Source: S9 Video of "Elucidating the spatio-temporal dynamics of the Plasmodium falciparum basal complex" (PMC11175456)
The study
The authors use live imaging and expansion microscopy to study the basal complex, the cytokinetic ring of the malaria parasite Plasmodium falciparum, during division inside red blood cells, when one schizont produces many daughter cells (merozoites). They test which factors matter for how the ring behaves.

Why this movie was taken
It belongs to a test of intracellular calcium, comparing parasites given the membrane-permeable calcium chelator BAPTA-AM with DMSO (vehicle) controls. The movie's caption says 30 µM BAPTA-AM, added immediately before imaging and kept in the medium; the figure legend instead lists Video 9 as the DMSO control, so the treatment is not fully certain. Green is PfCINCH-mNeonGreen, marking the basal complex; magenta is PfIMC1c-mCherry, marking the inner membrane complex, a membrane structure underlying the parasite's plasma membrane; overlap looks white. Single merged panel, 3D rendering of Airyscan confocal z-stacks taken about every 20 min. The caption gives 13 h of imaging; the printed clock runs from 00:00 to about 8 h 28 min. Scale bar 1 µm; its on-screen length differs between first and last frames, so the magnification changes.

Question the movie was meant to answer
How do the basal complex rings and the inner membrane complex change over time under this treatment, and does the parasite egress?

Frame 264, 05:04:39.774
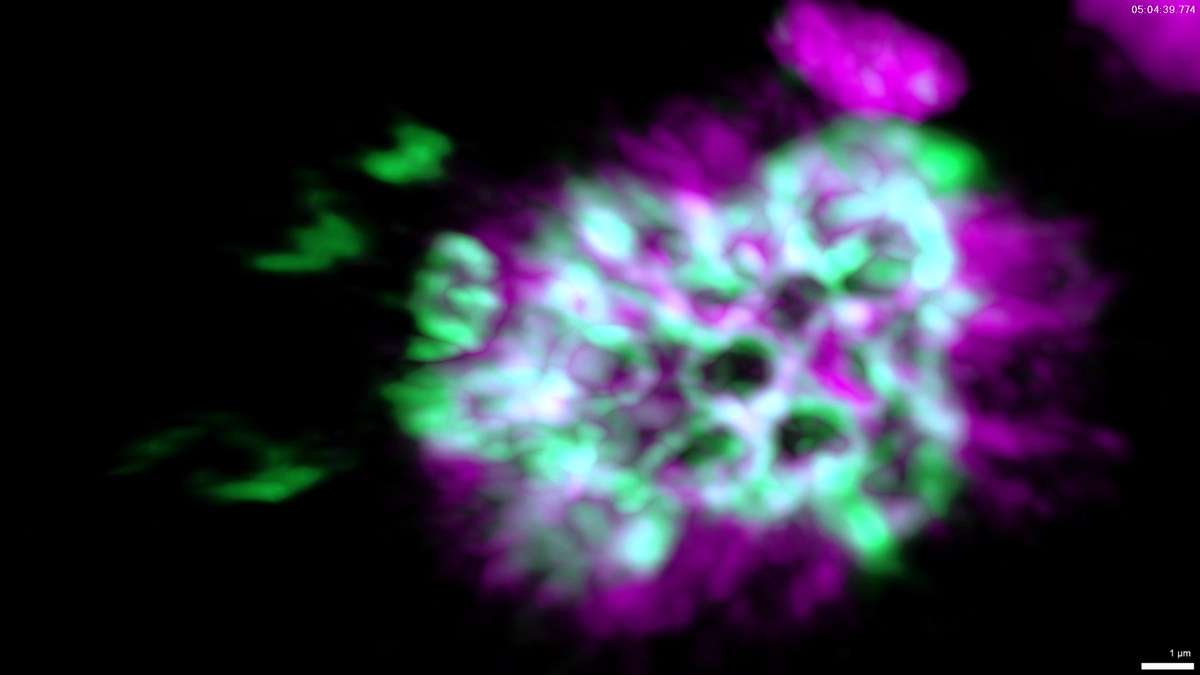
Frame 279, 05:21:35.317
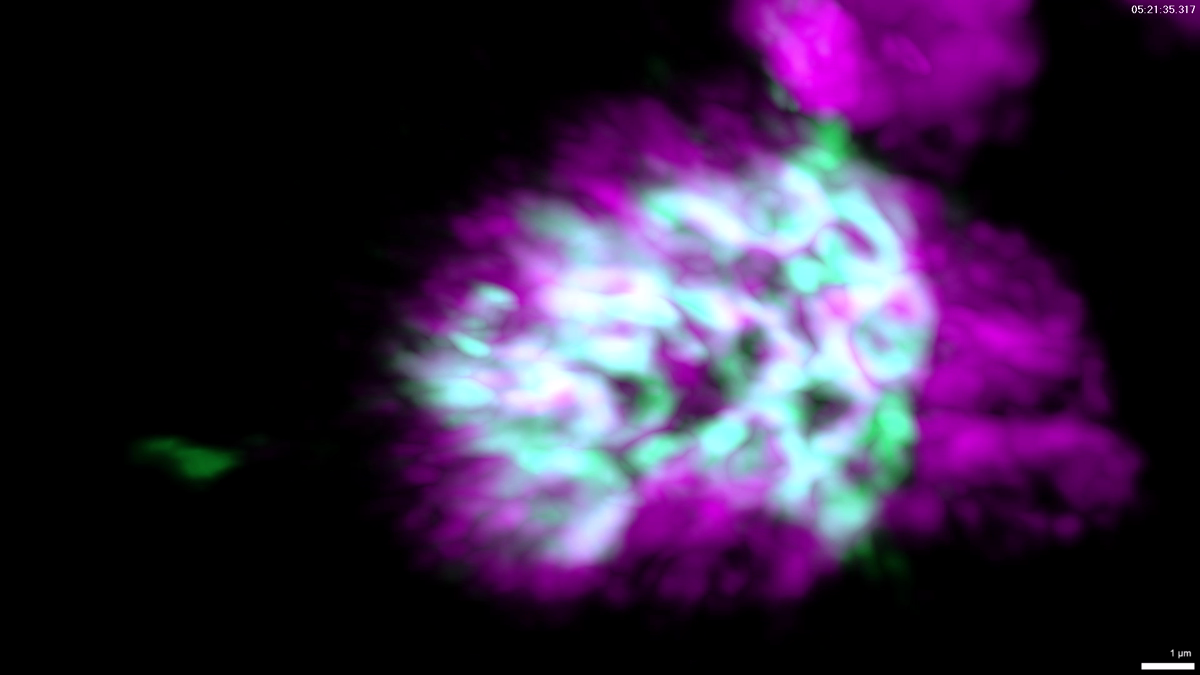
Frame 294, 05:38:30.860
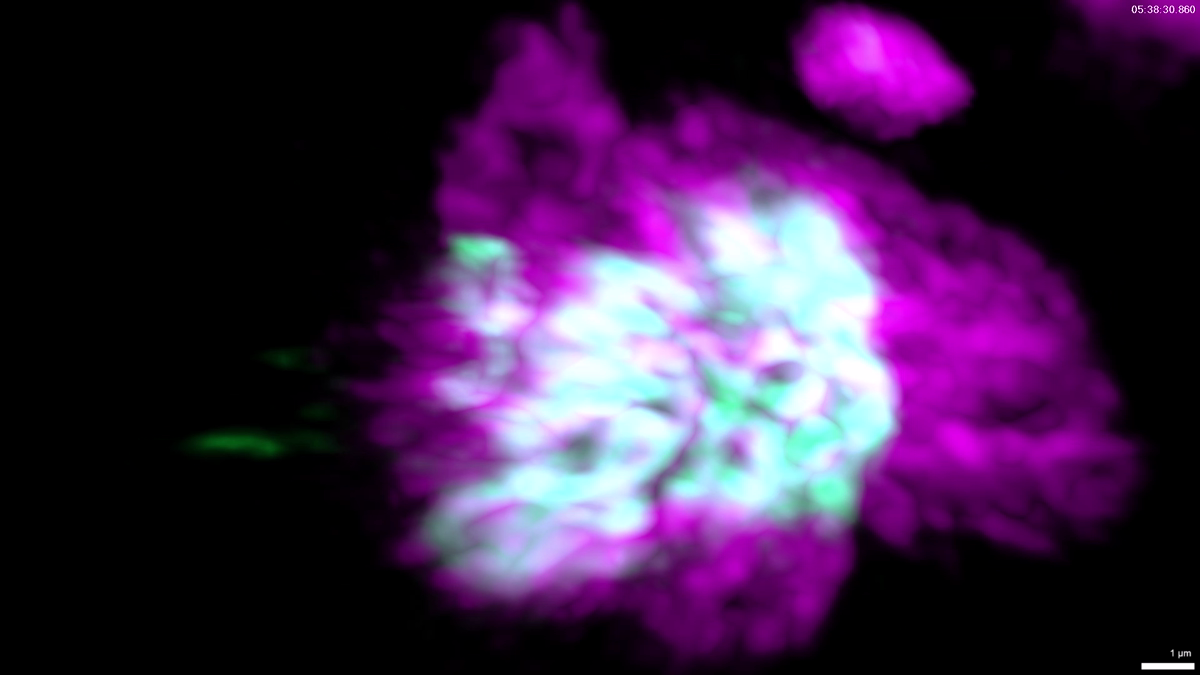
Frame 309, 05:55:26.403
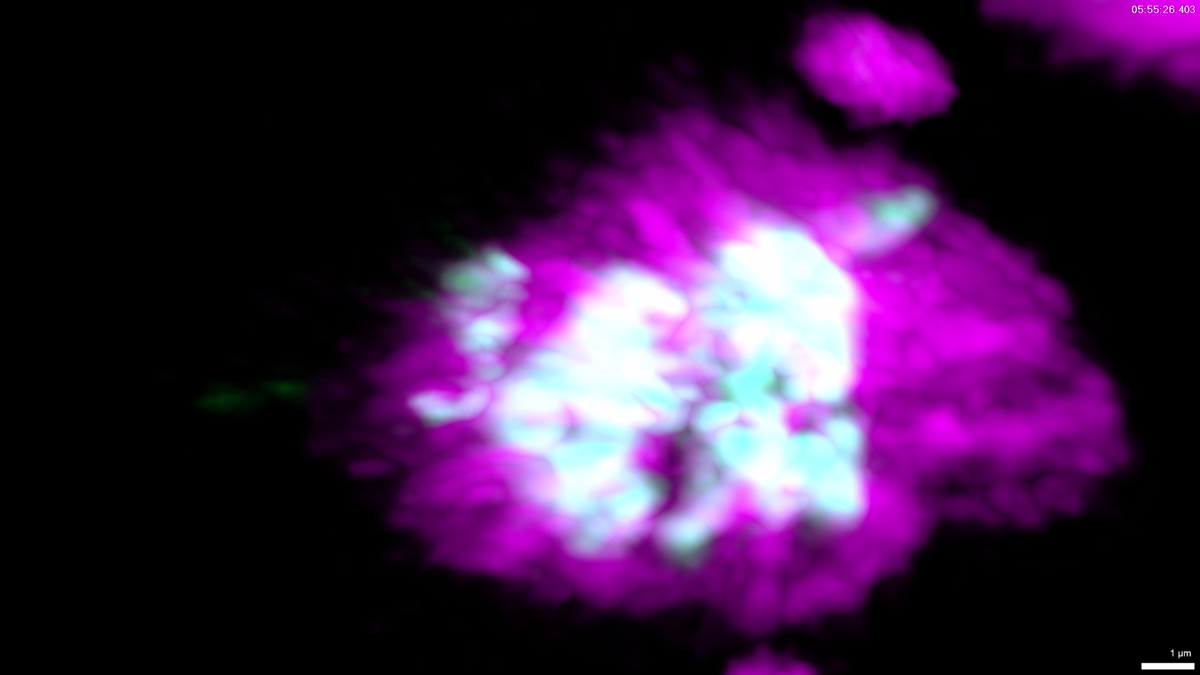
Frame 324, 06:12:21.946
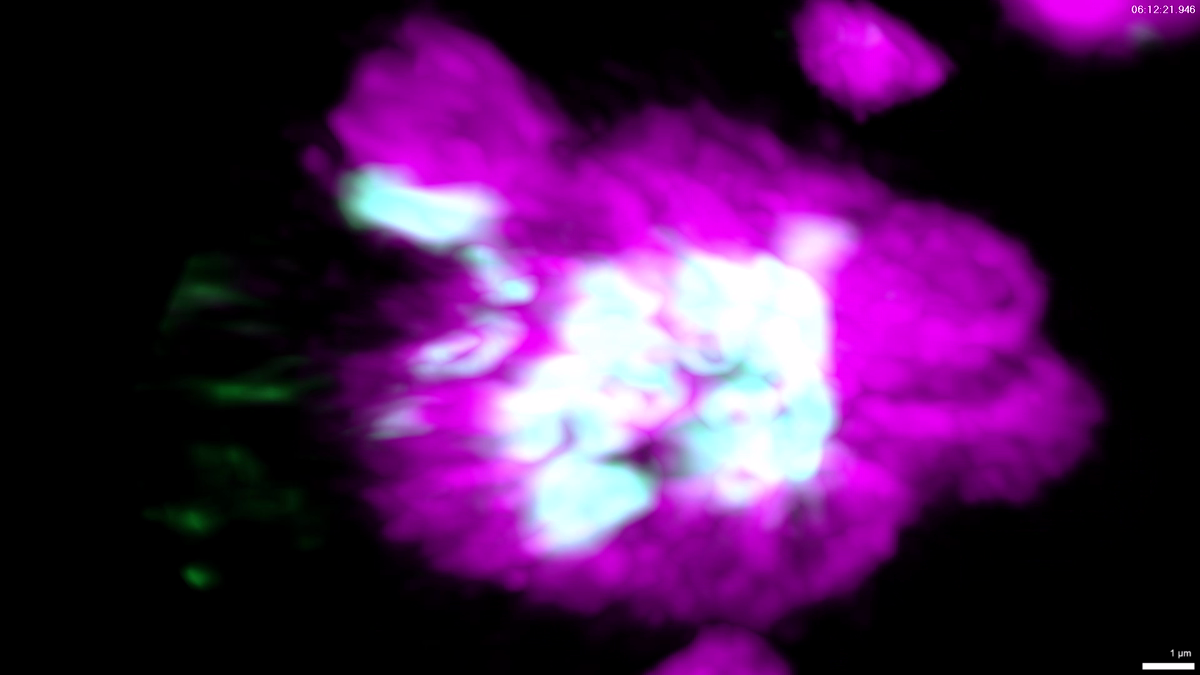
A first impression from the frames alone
Apparent contraction does not fit a calcium-chelated parasite as captioned. Seen: from about 5 h 05 min to 5 h 55 min ring openings disappear and PfCINCH becomes compact and much brighter, while PfIMC1c extends outward. From the notes, the companion movie, whose caption calls it DMSO, keeps rings open to 11 h. Inference: the two video labels may be swapped, as the figure legend suggests; if so, chelation spares expansion and scaffold growth but stops contraction. If this cell really had BAPTA, contraction would tolerate it or the chelator failed. Saturation and one cell per movie limit the claim.

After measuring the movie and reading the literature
Calcium-block movie and its control have swapped captions
The malaria parasite in this movie closes its division rings, and the paper's own figure shows this same cell labelled as the untreated control, so the captions of two supplementary videos were most likely exchanged and no new biology is needed.

When a malaria schizont divides, a basal complex ring closes off each daughter cell. The first reader noticed that rings in this movie close although its caption says calcium was chelated, and suspected that the S9 and S10 captions were exchanged. The closure is confirmed. The exchange is well supported but remains an inference: the deciding evidence, acquisition metadata, is not available, and no calcium was measured in either cell.

In S9, detected openings fall from 8 at time point 18 to 3 at time point 20 and none at the end. The PfCINCH share of the cell falls from 0.78 to a median of 0.29 over the last five time points. Brightness cannot be measured, because up to 48% of PfCINCH pixels are clipped.

Across all six movies of this marker line, one cell each, five end with a median of 0 or 1 detected openings: S9, two DMSO cells, one cytochalasin D cell and one jasplakinolide cell. Only S10 keeps 7. The share separates them less well. S10 also compacts, reaching 0.33, close to the 0.29 of two closing cells, and the detector undercounts some clearly open early rings. The claim therefore rests on counts plus the images, not on area.

The source paper shows which cell is which. All six panels of the Fig 9A row marked DMSO are recognisably S9, and the row marked 30 uM BAPTA-AM is S10; I matched these by eye. Legend and text agree, and field counts point the same way: 92% egress in DMSO against 14% in BAPTA-AM. Those counts also show exceptions: 23% of non-egressed BAPTA parasites contracted fully and 16% of non-egressed DMSO parasites did not. One cell's behaviour alone would not identify its treatment.

The reader's conditional conclusion, that chelation spares expansion and scaffold formation but stops contraction, is the authors' own, with one refinement: chelated rings contract to about half of maximum before stalling. These single-cell movies cannot test that cause. Earlier work on BAPTA and egress followed no basal complex marker, and Toxoplasma work on constriction was genetic.

Rivals are a BAPTA cell too advanced to stop, unlikely because S9 starts with very small rings, and failed chelation, which blocked egress in the population argues against.

For reuse: within a held time point the scale bar shrinks to 0.83 while the image scales to 0.98, and the clock steps 16.9 min here and 2.5 min in S5, not the nominal 20. Neither should be used for measurement unchecked. The result is a likely caption error, already resolved by Fig 9A.

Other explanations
1) S9 had BAPTA-AM but was too advanced to be stopped, the paper's own account of contracted BAPTA cells. Against: S9 starts with very small rings before expansion, and Fig 9A calls it DMSO. About 2%.
2) BAPTA-AM was added to S9 but did not chelate. For: I found no calcium reporter used under BAPTA; S9 Fig validates A23187 only. Against: only 14% of BAPTA parasites egressed, so the drug worked in the population. About 1.5%.
3) Closure is a display effect of saturation or zoom. For: clipping reaches 48%, and the scale bar is unreliable. Against: 3 lumens remain of 8 when 25% is clipped (tp 20); 4 other cells close, S8 with at most 14% clipped in the sampled frames. About 1% for closure itself; the brightness gain does remain unusable.
4) S10 is a DMSO cell that failed by chance. For: 16% of non-egressed DMSO parasites were not fully contracted. Against: figure labels. About 0.5%.

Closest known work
PMC11175456 (source, opened): same cells and same conclusion, nothing left as new except that captions and figure disagree and that scale bar and clock are unreliable. PMC3564835 (Glushakova 2013, passages opened): BAPTA in the last 45 min blocks P. falciparum egress, blocked schizonts look normal by morphology; same drug and egress block, no basal complex marker. PMC5477499 (Toxoplasma, passages opened): myosin J and centrin 2 are essential for basal complex constriction; genetic, another parasite, no chelation. PMC6522492 (PfCINCH, not opened, abstract opening only). Three topical searches gave nothing closer.

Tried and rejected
Micron areas and diameters from the scale bar: dropped, bar and image disagree. Largest-fragment share (final values 0.07 S9, 0.22 S5, 0.14 S7, 0.11 S6, 0.13 S8, 0.42 S10): biased once PfCINCH breaks into fragments, replaced by a check. Green intensity as compaction: clipped. Late re-widening of S10 rings, suggested by eye: median lumen 38-49 px with no trend over tp 26-38, but the detector missed obvious lumens, so inconclusive. Numerical registration of Fig 9A to the movies: not possible. A first all-movie script returned nothing; a sampled version succeeded.

